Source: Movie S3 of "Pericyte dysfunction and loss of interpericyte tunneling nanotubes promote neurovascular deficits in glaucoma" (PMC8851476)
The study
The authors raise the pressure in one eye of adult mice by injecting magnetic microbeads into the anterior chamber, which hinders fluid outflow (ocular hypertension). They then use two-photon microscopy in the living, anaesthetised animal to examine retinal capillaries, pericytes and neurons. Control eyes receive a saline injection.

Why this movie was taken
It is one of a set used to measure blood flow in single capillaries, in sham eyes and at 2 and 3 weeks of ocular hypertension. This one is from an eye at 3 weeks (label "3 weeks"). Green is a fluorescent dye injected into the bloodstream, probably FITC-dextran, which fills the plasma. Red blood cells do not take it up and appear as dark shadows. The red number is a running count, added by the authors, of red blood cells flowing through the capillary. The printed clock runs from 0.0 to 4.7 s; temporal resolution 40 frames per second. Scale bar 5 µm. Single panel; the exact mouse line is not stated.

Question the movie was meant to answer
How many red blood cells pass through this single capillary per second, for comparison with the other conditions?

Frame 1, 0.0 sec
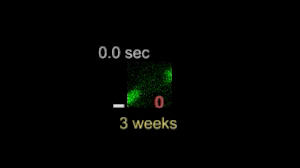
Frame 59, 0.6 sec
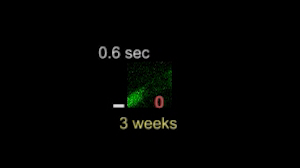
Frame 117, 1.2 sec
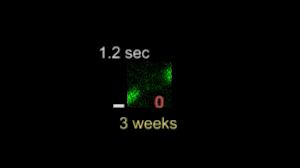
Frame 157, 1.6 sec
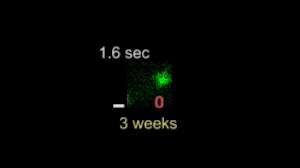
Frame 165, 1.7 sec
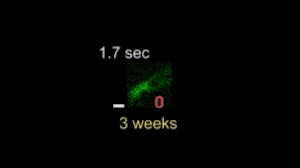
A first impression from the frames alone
Every clear halt contains one cycle of the sideways sway and dimming, so flow may be gated at the breathing rate. The notes linked stall release to sway peaks and treated the first stall as an exception. Judged by when cells sit still, the match is closer. The column is halted or nearly so at each dimming (about 0.8, 2.0-2.1, 3.3-3.4 and 4.5 s). Most fast transport falls between dimmings (2.2-3.1 and 3.6-4.4 s). Halts 2-4 start about 1.3-1.4 s apart, similar to the sway interval. Tissue motion alone cannot hold a cell in place inside the vessel. Breathing-linked arterial, venous or eye pressure could therefore push a barely perfused capillary below the pressure needed to move cells. With ocular hypertension, small venous or intraocular pressure swings could matter more than in a normal eye (inference). Four cycles could still be chance, and the first halt outlasts its sway by about half a second.

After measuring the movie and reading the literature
Blood cells pause repeatedly at one capillary spot
In one retinal capillary of a mouse with raised eye pressure, all seven pauses that could be measured had the front of the cell column at about the same, apparently narrow, place; three of four longer halts ended as the tissue swayed furthest, but the longest ignored a full sway, so breathing as the gate is not established.

The reader proposed that each halt of this capillary contains one cycle of sway and dimming, so breathing may gate flow. What the claim needs first, a breathing or pressure record and many cycles, does not exist here: there are four cycles in one vessel.

I rebuilt the 192 true exposures and made a space-time plot along the vessel. The sway is real. The whole segment shifts about 1.6 µm sideways at about 0.71, 2.14, 3.52 and 4.60 s, and the left end dims to roughly half. The halts are real: the dark column stands still at 0-1.6, 1.75-2.16, 3.20-3.49 and, briefly, 4.49-4.56 s. Motion does not fake them, because the full sway inside the first halt leaves the change signal several times below that of a cell transit.

The match in time is partial. Three of four halts end within about 0.05 s of a sway peak. The longest lets one full sway pass and lasts another 0.9 s. With all four, p = 0.05; only dropping the longest gives 0.0003. Movement is unrelated to sway position (p = 0.38) and weakly related to its direction (p = 0.005 to 0.016), a test chosen after the first failed. Strict gating is wrong; a bias on release remains possible.

Another regularity fits better. Flow runs right to left, and in seven of seven pauses with a measurable front, the front rests 12-18 px along a 50 px track. There the plasma-filled lumen looks 3.4-3.5 µm wide, against 5.5-6.2 upstream and 4.3-4.7 beyond. Pauses occur there at sway troughs too, and dwell does not follow the sway on arrival (n = 10). Against this, four of ten arrivals passed freely, the waist is dim and off-centre and may be a bend out of focus, and my edge finder cannot see pauses in the last 9 px. I infer plugging at a narrowing, about 55% likely; a pericyte there is untested.

Other movies cannot decide: S1 and S2 last about a second, and S8 was not tracked cell by cell.

The source paper shows lower flow, constriction-linked stalls and blockage. I found no timing against motion in what I read; Figs 2 and 3 and Movie S4 were not opened. Other work describes transient stalls that can repeat in one capillary, cardiac pulsatility and breathing-related retinal motion. This is mainly a known kind of stall, with a weak, unproven timing hint.

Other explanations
1. Breathing-linked pressure biases when a lodged cell is released (about 20%). For: 3 of 4 releases within about 0.05 s of a peak; movement against sway slope p = 0.005-0.016. Against: 1 of 4 ignores a peak; no relation to sway position; dwell unrelated to sway at arrival; four cycles; post hoc. Strict gating in every cycle is contradicted by halt 1.
2. Irregular halts whose cause lies outside the view, such as upstream or downstream resistance or a branch, overlapping the sway by chance (about 20%). For: release test p = 0.05 with all halts. Against: the shared front position, if not due to the method, points to a site inside the view.
3. Image motion or defocus making moving cells look still (about 5%). Against: during halt 1 a full sway keeps the change measure near 0.1 or below while true transits reach 0.4-0.8, and plasma borders stay visible, shifting only 3-4 px.
Separate doubts, not competing: whether the sway is breathing at all (coherent motion and dimming at about 0.7-0.9 Hz suits slow anaesthetised breathing, inference only), and whether the roughly 13 µm dark column is one cell, several, or a white cell (not resolvable with plasma dye).

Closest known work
Nearest: PMC8851476 (source, opened in passages). Same model; pericyte constrictions stalling RBCs and more blockage in OHT. Left over: repeated sub-second pauses at one site and their timing against sway in this movie.
PMC8842443 (opened in passages): mouse retinal capillaries; stalls by a single stuck cell, seconds to minutes, always reperfused, 2 of 9 and 2 of 7 repeating in the same capillary; cardiac pulsatility; retinal motion from heart and breathing out of phase with flow in five capillaries. Differs: no OHT, no breathing-timed release.
PMC6516827 (opened in passages): breathing-related eye motion corrected; cardiac flow pulsatility not a motion artefact. Differs: no breathing-timed stalls in the passages read.
PMC10495839 (opened in passages): cortical capillary stalls, most under 8 s. Differs: brain; no breathing phase in the passages read.
PMC11377452 (search result only, not opened): human retinal venous pressure at raised airway pressure; at most a lead for the pressure idea.

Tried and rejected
Halts as an illusion of motion: rejected by halt 1, which holds a full sway without a transit. Movement against sway position: none (p 0.38). Dwell against sway slope or time to next peak: none (rho 0.14, p 0.70; rho -0.36, p 0.31; n = 10). Heart rhythm in halt 1: no dominant 3-5 Hz peak in residual sway or brightness. S1/S2 sway: ranges 1.0 and 2.8 px but mixed with passing cells and too short. S8: soma tracking failed in a check and was noisy; vessel shifts mostly under 0.4 px after the trap, no cell tracking. First zoom script failed, redone in a check.

